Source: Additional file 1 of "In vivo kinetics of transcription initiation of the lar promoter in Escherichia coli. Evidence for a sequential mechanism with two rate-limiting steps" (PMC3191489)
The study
The authors image individual RNA molecules in living E. coli DH5α-PRO cells, measure the intervals between successive RNA productions in the same cell at different inducer levels, and ask what they say about how transcription starts.

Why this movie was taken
It is an example of the time series behind the interval measurements. The cell carries two plasmids: one makes MS2d-GFP, a fluorescent protein that binds RNA; the other makes, from the lar promoter, a target RNA (mRFP1 plus 96 MS2 binding sites). A tagged RNA is detected as a spot of GFP fluorescence. Target RNA was induced with 0.01 mM IPTG and 0.067 mM arabinose, about 1% of the full-induction doses; this does not match the 5% (weak) or 15% (medium) in the Methods, so the regime is unsure. Single greyscale confocal panel, cell on an LB-agarose pad at about 24°C. Imaging began about 7 min after induction, about one image per minute for about 2 h. Top left: time in seconds (464 to 7819); top right: cell number (5). Frames are repeated in the file. No scale given.

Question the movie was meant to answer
Do tagged RNA spots appear or change in this cell after induction, and if so when and where?

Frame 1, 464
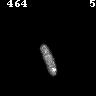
This *E. coli* cell carries a two-part system for reporting single transcription events. One plasmid supplies MS2d-GFP, which fills the cytoplasm. On the other, the lar promoter is repressed by LacI and activated by AraC with arabinose; IPTG lifts the repression. When RNA polymerase transcribes the target, the 96 binding sites collect many MS2d-GFP molecules, so a single RNA can stand out as a spot. In other work this coating also protects the RNA from degradation, so spots persist and each new RNA adds signal. The experiment asks how long the promoter takes between successive productions.

Now, early in induction, the cell is a single rod with no obvious constriction, and free MS2d-GFP gives it a grainy glow along its length. One compact focus, clearly brighter than this background, already sits close to one pole, toward one side of the cell. It is probably at least one tagged RNA, pushed toward the pole because the nucleoid tends to exclude such bulky complexes. Since inducer uptake and transcription of a long RNA both take minutes, it may come from leaky expression before induction; an MS2d-GFP aggregate is also possible. A fainter patch toward the opposite end is not distinct enough from the grain to call an RNA.

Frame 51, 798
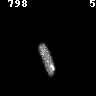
The cell probably now holds a second tagged target RNA. A separate focus stands out about a third of the way in from the opposite pole by clock 619 and stays there through 738, which is too long and too localized for cytoplasmic grain. MS2d-GFP coating a newly made transcript would produce this, and the off-pole position could mean the RNA is still near its plasmid or the nucleoid edge. The faint patch seen there at 464 leaves open that an older RNA moved into focus.

By 798 that focus is no longer distinct. Coated RNAs are known to resist degradation, so it more likely left the thin confocal plane than decayed; joining the polar focus is possible but unproven.

The original focus persists, crossing the cell's width at the pole and returning, then sitting slightly farther from the tip. It is mobile but confined, as expected for a bulky complex hemmed in by the nucleoid. Its brightness varies, but not steadily enough to count another RNA.

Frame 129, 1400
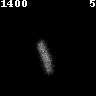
The tagged RNA complex near the pole is still mobile, and its visibility depends on where it sits in the confocal slice. No focus shows at 918, yet a strong one is back at 980, in the same region. Decay followed by a new transcript reaching full brightness within a minute is unlikely, so the complex probably left the plane and returned; the whole cell is also dimmer at 918, which fits a focus shift. It is lost again from 1340 to 1400, in a similarly dim cell, and this too need not mean RNA loss.

At 980 the focus is broad, as if two complexes lay side by side, perhaps including the second RNA or a new one. It is already compact by 1042, so no production can be counted.

From 1042 to 1278 the complex moves inward along one side, from about a fifth to just over a third of the cell length. That weakens my earlier idea of polar confinement: it can probably slip between nucleoid and envelope. The second focus has not clearly returned.

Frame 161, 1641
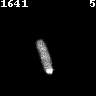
The tagged target RNA is back in view, and the cell now shows its strongest focus of this interval, packed into one pole. No convincing focus shows at 1458 or 1518, only small grains near the other pole in the sharper 1518 image. By 1578 an elongated bright patch lies along one side near the pole, and by 1641 it is a compact mass filling the tip. The patch probably reflects a moving complex or several RNAs close together, which then settled in the nucleoid-free polar cytoplasm.

The cell body also sharpens and brightens, so much of the reappearance is probably a return to focus, supporting the earlier view that the RNA was not lost. The focus gains far more than the cytoplasm between 1578 and 1641, however, so RNAs may have gathered there or a newly completed transcript may have joined. The signal looks saturated, so it cannot be converted to an RNA count, and a production event remains possible but unproven.

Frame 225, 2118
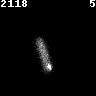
The tagged RNA complex stays in the same half of the cell and keeps roaming there, with no convincing sign of a new transcript. From the pole tip it moves inward along one side to about a quarter of the cell length by 1760, lies nearer the cell's midline at 1880, then returns to the side and sits closer to the pole at 2118. My earlier suggestion that it had settled at the pole was therefore wrong. The nucleoid probably restricts rather than traps it, leaving it to diffuse through polar cytoplasm and along the envelope.

The broad mass of 1641 is smaller at 1698 and 1820, then as large again at 1880–1938, so its size probably reflects how its RNAs are spread or how deep they lie, which weakens the case for production at 1641. It weakens at 2000, is only a faint haze at 2060 as the cell dims and blurs, and is compact and bright at 2118. That return within a minute again fits movement through the confocal slice better than decay and replacement. No separate second focus appears, although saturation could hide an RNA joining this one. Its persistence fits coated, degradation-resistant RNA, but an MS2d-GFP aggregate would persist too.

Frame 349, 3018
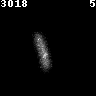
The target RNA complex stays mostly at its usual pole, and late in the interval a separate inner complex emerges, possibly a new target RNA. The polar focus is small at 2180, fades to a weak patch at 2239–2300 and is bright in almost the same place by 2422; loss and replacement there is less likely than the complex leaving the confocal slice and returning. From 2366 to 2899 it is seen at the pole each time, so the nucleoid-free pole probably does hold it for minutes, more than my last note allowed. A faint patch about a quarter of the cell length from the opposite pole, at 2180–2366, lies where the early second focus was lost and may be the same RNA at another depth.

At 2778 a weak spot appears about a third of the cell length inward, across the cell's width from the still-bright polar focus, so it is not the whole complex relocated. It is brighter at 2899 and a compact focus at 2960, over two-fifths of the length inward. It could be a new transcript collecting MS2d-GFP, an RNA released from the polar cluster, or an older one drifting into the slice. At 3018 it is more diffuse, the polar focus having faded at 2960 and gone. The cell is dimmer and blurrier, so defocus may hide the polar RNA; production remains unproven.

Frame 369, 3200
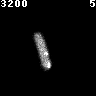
The cell now holds at least two separate tagged complexes, making the inner one the best candidate so far for a newly produced target RNA. Diffuse at 3018, it is a compact spot again by 3082, although the cell body is no brighter. Because it was already compact at 2960, this looks like a shift in depth or a spreading and regathering of signal, not a transcript steadily gathering MS2d-GFP; in related work new RNAs are tagged quickly (PMC4182640). It stays about two-fifths of the cell length from the pole through 3200, far less mobile than the earlier roaming complex; it may be held near its plasmid or wedged between nucleoid and envelope.

The polar focus is still missing at 3082, then bright at 3138 and broader at 3200 as the cytoplasm also brightens, supporting defocus rather than RNA loss. Its strong return also weakens the idea that the inner RNA split from it, but saturation prevents a proper comparison, so production is plausible, not proven.

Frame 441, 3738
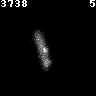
The cell now carries at least three separate tagged complexes. The newcomer lies more than a quarter of the cell length from the opposite pole, is visible at 3258, weak at 3318, compact at 3380, fainter and slightly farther inward at 3438, and gone by 3500. It coexists with the other two, so it is not either of them relocated. It could be a new target RNA, but it appears close to where the early focus of 619–738 was lost and faint signal showed at 2180–2366, so an old coated RNA re-entering the confocal slice fits equally well.

The inner complex persists, shifting from about two-fifths of the cell length to near midcell. That lasting signal supports a stable, coated RNA, perhaps in a gap between nucleoids. The polar complex crosses the cell's width by 3258, then becomes rounder and moves back toward the midline by 3618. At 3738 it is reduced to a diffuse patch in a dimmer cell while the inner spot remains, so the two probably lie at different depths. No production event is certain.

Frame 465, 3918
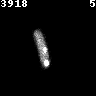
Both established RNA complexes persist, and the polar one was hidden rather than lost at 3738. It is compact again by 3798 in its old place, then stays bright at the side of the pole and sits nearer the midline at 3918. A return within a minute, while the cytoplasm also brightens and the cell outline sharpens, fits re-entry into the confocal slice better than decay and new transcription.

The inner complex remains near midcell, about a quarter of an hour after it first became compact at 2960. It moves from one side toward the cell axis by 3798–3860, then back to the side and slightly toward the polar complex by 3918. Such small excursions suggest local confinement, perhaps between nucleoids or by its plasmid, which this movie cannot distinguish. Its larger, elongated shape at 3918 could mean a second RNA beside it, but better focus may explain this, and saturation prevents a count.

The third complex has not returned; the speck on its side of the cell at 3738 is gone by 3798. No new production is established.

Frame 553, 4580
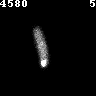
The midcell RNA complex probably contains at least two tagged molecules. At 4460 a smaller spot lies beside the main one across the cell's width, which supports the second RNA suggested by the elongated focus at 3918. The pair is bright while the cytoplasm is dim, so a general gain in focus does not explain it. The partner could be a new transcript, an RNA loosened from the cluster or the third complex returning; movement during the scan could also double one spot. By 4520 the signal is a single tilted focus on the other side, so the doubling is seen at one time point only and does not establish production.

The inner complex also drifts, with backward steps, from just short of midcell at 3918 to about three-fifths of the cell length from the usual pole by 4460, so its confinement is looser than I suggested.

The polar complex crosses to the other side by 4219 and back by 4400, and is two-lobed at 4160, as if it too held more than one RNA. At 4520 it disappears while the midcell focus is bright; at 4580 it is bright again and only a faint speck remains at midcell. Such alternation fits stable RNAs at different depths entering and leaving the confocal slice, rather than decay of either.

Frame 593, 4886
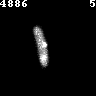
The midcell RNA complex is back, so its loss at 4580 was probably movement out of the confocal slice rather than decay. A weak patch at 4642 becomes a distinct spot on one side by 4702. Signal then appears nearer the axis at 4761 and on the opposite side by 4819, ending as a bright focus just past midcell at 4886. It changes sides but barely shifts along the cell, as expected if flanking nucleoids confine it. At 4819 a fainter patch lies beside the side spot, modestly supporting two RNAs there. The stronger focus at 4886 could include a new transcript, but the cytoplasm is also somewhat brighter and production is not established.

The polar complex is saturated and two-lobed at 4642, then by 4702 only a diffuse patch remains about a quarter of the cell length inward. The cytoplasm does not dim, so whole-cell defocus is a poor explanation. The complex probably moved inward and to another depth, or its RNAs spread apart. The patch brightens by 4886 without becoming compact again.

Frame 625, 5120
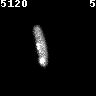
The midcell complex most likely holds at least two tagged RNAs that move together within a small region. Only a weak patch remains near midcell at 4938, but by 5000 bright signal spans the cell's width with a lobe at each side. It gathers near the axis at 5059, and by 5120 lies along the opposite side from 4886 as two touching lobes. Doubling by movement during a scan could explain one such image, but the recurrence since 4460 makes a real pair more convincing. Confinement between nucleoids would allow this shuffling across the cell with little travel along it. A new transcript may have joined, but the pair probably predates this interval and saturation prevents a count.

The polar complex is compact again by 4938, on one side of its usual pole, and stays there before edging toward the midline by 5120. That quick recovery without marked cytoplasmic brightening suggests its RNAs moved in depth or regathered, rather than being lost and replaced. No production event is established.

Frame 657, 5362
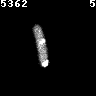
The midcell complex behaves as at least two tagged RNAs that can separate and regather, strengthening the case for a real pair. At 5178 a compact focus on one side is joined by fainter signal to a streak on the other. At 5240 bright signal lies only along that second side, stretched into two lobes and centred about two-thirds of the cell length from the usual pole. It is compact nearer midcell at 5302, then broad again and slightly farther out at 5362. This excursion corrects my last note's claim of little travel along the cell: the RNAs probably slip between nucleoid and envelope, which weakens the idea of tethering to a plasmid.

The polar complex crosses to the other side by 5302 and forms a large, two-lobed mass at the tip by 5362. The cytoplasm barely brightens, so a newly joined transcript is possible, but rearrangement or a change in depth of existing RNAs would look similar, and saturation prevents a count.

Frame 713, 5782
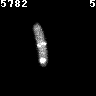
Both RNA clusters persist and keep rearranging, but the cell shows no clear new target RNA. The midcell complex switches sides between 5362 and 5420 and is back by 5479, then spans the cell axis at 5539. It is on the far side again at 5660 and back at 5720, then forms a two-lobed band across the cell's full width at 5782. These repeats fit at least two coated RNAs that cluster and spread apart within a minute. The complex also drifts from about three-fifths of the cell length from the usual pole back to midcell, staying in a narrow zone that is probably a gap between nucleoids, though DNA is not labelled.

The polar complex shrinks to a compact spot on the opposite side by 5479, weakening the case that its large mass at 5362 included a new transcript. It is large again at 5600, but by 5660 has moved as a rounder focus a quarter of the cell length inward, leaving the pole empty. By 5720 it is back near the tip, large and two-lobed, so polar cytoplasm holds it only loosely. Rearrangement of existing RNAs explains these changes, but saturation could hide an addition.

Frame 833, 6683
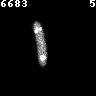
The midcell complex leaves its zone and reaches the previously empty pole, so both ends of the cell now hold tagged RNA. Its path is a back-and-forth one. From about half the cell length from the usual pole at 5840 it is at 0.6 by 6080, back near midcell at 6138, at 0.7 by 6198 and 0.6 again at 6320. It then moves outward, from 0.7 at 6382 to almost 0.9 at 6618 and 0.8 at 6683, while midcell empties. Such steps suggest one complex wandering past an obstacle and being caught beyond it, more than loss plus a new transcript or steady transport. It changes sides by 5960 and again by 6080, follows one side for much of 6080–6444, then crosses the axis to the other by 6558, probably slipping between nucleoid and envelope into nucleoid-free cytoplasm. This corrects my view that a gap between nucleoids held it in place; such a gap was at most a temporary trap.

The complex is stretched along the side at 6198 and two-lobed across the cell at 6683, so its RNAs probably travel as a loose cluster. No new production is established.

The polar complex reaches the tip at 5900, then switches sides repeatedly and sits about a fifth of the cell length inward by 6683, still confined to its end.

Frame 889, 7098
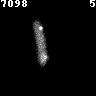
The complex that travelled from midcell now stays near its new pole, as expected if nucleoid-free polar cytoplasm retains bulky coated RNAs. It remains about a fifth of the cell length from the tip for roughly seven minutes, and no focus reappears at midcell, supporting relocation over loss and a new transcript. Its signal draws together from a band across the cell at 6804 to an oval at 6858–6920, then a small spot that lies on one side at 6978 and on the other at 7040–7098. Its RNAs may have clustered tightly, or one may have left the confocal slice.

The complex at the usual pole is more restless. It is broad at 6740–6804, compact on one side and a quarter of the cell length inward at 6858, diffuse at 6920, compact and bright on the opposite side at 6978, then weakens there to a patch by 7098. The cytoplasm also dims gradually from 6858 on, so a focus shift probably contributes, with the complexes at different depths; decay is less likely given its earlier returns. No new RNA is evident.

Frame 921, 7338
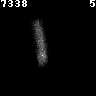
Both tagged RNA complexes lose their compact foci, more probably by leaving the confocal slice than by decay, since coated RNAs are known to be stable and both have returned after earlier gaps. The complex at its new pole goes first from a compact spot to a large two-lobed mass reaching the tip at 7160, as if at least two RNAs in it had spread apart again. It is a weak spot at the tip's other side by 7220 and absent by 7279, so nucleoid-free cytoplasm confines it to that end without fixing its position.

The complex at the usual pole is already without a focus at 7160, while the other is brilliant, so the two probably lie at different depths. A broad haze remains there through 7338, about 10–20% brighter than the cytoplasm at midcell, as an RNA complex just outside the slice would give. The cytoplasm then dims and the cell edges blur through 7338, supporting a focus shift, though bleaching could add to it. The newer-pole RNA leaves no such haze, so its loss cannot be excluded from these images. The specks at 7279–7338, including one about a quarter of the cell length from the usual pole, are too small to call RNAs, and no production is evident.

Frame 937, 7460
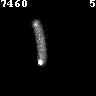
Both tagged RNA complexes return to their poles, so their absence at 7279–7338 was probably a passage out of the confocal slice rather than RNA decay. At 7398 a small, elongated spot lies on one side near the newer pole and a diffuse patch sits near the usual pole. The cytoplasm brightens and the cell edges sharpen through 7460, so bleaching, left open in my last note, did not cause the brief disappearance. The glow recovers only to its 7160 level, about a quarter below that at 6683, so bleaching or dilution by growth may still underlie a slower decline.

The two complexes then change in opposite directions. The usual-pole signal gathers into a compact, saturated focus on one side of the tip, while the newer-pole signal becomes a weaker, broader patch on the other side. Different depths or local rearrangement of RNAs probably explain this. Nucleoid-free cytoplasm appears to keep each complex at its end while letting it cross the cell's width.

Midcell stays empty of foci. The strong usual-pole focus could include a new transcript, but earlier rebounds and saturation leave production unproven.

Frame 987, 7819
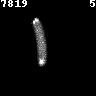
The cell ends the movie with tagged RNA complexes at both poles and none at midcell, as expected if the nucleoid excludes bulky coated RNAs. The usual-pole complex spreads into a weak, partly two-lobed patch by 7580–7640, then is compact and saturated again at 7700. The newer-pole complex brightens into two lobes at 7580, shrinks to a spot by 7640, vanishes at 7700 and is brilliant again at 7760. Because that pole blurs and the cytoplasm dims at 7700 while the other complex is bright, the two probably lie at different depths and this one briefly left the confocal slice.

At 7819 the newer complex is again two-lobed, supporting at least two RNAs there that gather and separate within a minute. With the usual-pole complex, the cell probably holds three or more RNAs, against one clear focus at 464. At similar cytoplasmic brightness the spots also cover more than twice the area they did in the first twenty minutes of imaging. That suggests production since then, most plausibly including the inner complex that emerged around 2778–2960, but older RNAs entering the slice or MS2d-GFP aggregates remain possible. No new production is evident now.

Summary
The lar promoter is repressed by LacI until IPTG relieves it, and AraC with arabinose activates it. Each target RNA carries 96 sites that gather MS2d-GFP into a focus above the cytoplasmic glow. In the same strain such RNAs are tagged quickly and are effectively immortal for 3–4 h of imaging (PMC4182640), so foci should persist and accumulate.

At 464 s this cell already has one focus near a pole. A second appears at 619–738 and is lost, and a focus reappears near there at 3258–3438. An inner complex emerges at 2778–2960, then stays around midcell while the polar one keeps roaming its end. From 4460 the inner complex often looks double. Between 5840 and 6618 it wanders, with backward steps, to the opposite pole, and both poles hold complexes to 7819, with midcell empty. Repeated losses and returns, often of one complex while the other stays bright, probably reflect movement through the confocal slice. The pattern fits long-lived RNAs held in nucleoid-free cytoplasm, although DNA is unlabelled; protein aggregates also collect at poles and midcell by diffusion and nucleoid occlusion (PMC3636022).

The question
Partly. Tagged foci do appear and change after induction. One is present at 464, so it may predate induction. The best candidate for a new RNA is the inner complex, faint at 2778 about a third of the cell length from the usual pole, stronger at 2899 and compact at 2960. The foci at 619–738 and 3258–3438, toward the other pole, are weaker candidates. Total tagged signal probably rises too: in images of similar cytoplasmic brightness, the area of bright spots roughly doubles from 1500–2600 to 5200–6900. Most of the gain is outside the usual pole, and the larger area is still there at the end. The count probably rises from one clear focus to three or more, as the two-lobed complex at 7819 suggests. Exact production times cannot be read: the foci saturate, cluster and leave the slice, and aggregates remain possible. One cell also says nothing about inducer level.

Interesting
1. The cell lengthens by slightly over 40% from 464 to 7819 without visible constriction, a doubling time near four hours. It is probably growing slowly at 24°C; a division delay from plasmid or MS2d-GFP burden is a guess. I am fairly sure of elongation, not its cause. Compare plasmid-free and uninduced cells with a membrane dye.

2. The inner complex leaves midcell for the empty pole. It returns toward midcell at 6138 and 6320 before staying away, which looks more like diffusion past a barrier and polar capture than steady transport. Nucleoid rearrangement as the cell grows might have opened the way, and both future daughters could then receive RNA. The relocation is likely, the mechanism uncertain. Label DNA with HU-mCherry, and repeat with nucleoids condensed or absent.

3. Complexes repeatedly split into two lobes and regather within a minute (5000, 5782, 6683, 7819). RNAs may attract each other through MS2d-GFP, or merely share a confined space. I am moderately sure there are several RNAs, unsure of attraction. Take fast, unsaturated z-stacks, count RNAs by FISH, and use a coat protein variant less prone to aggregation.

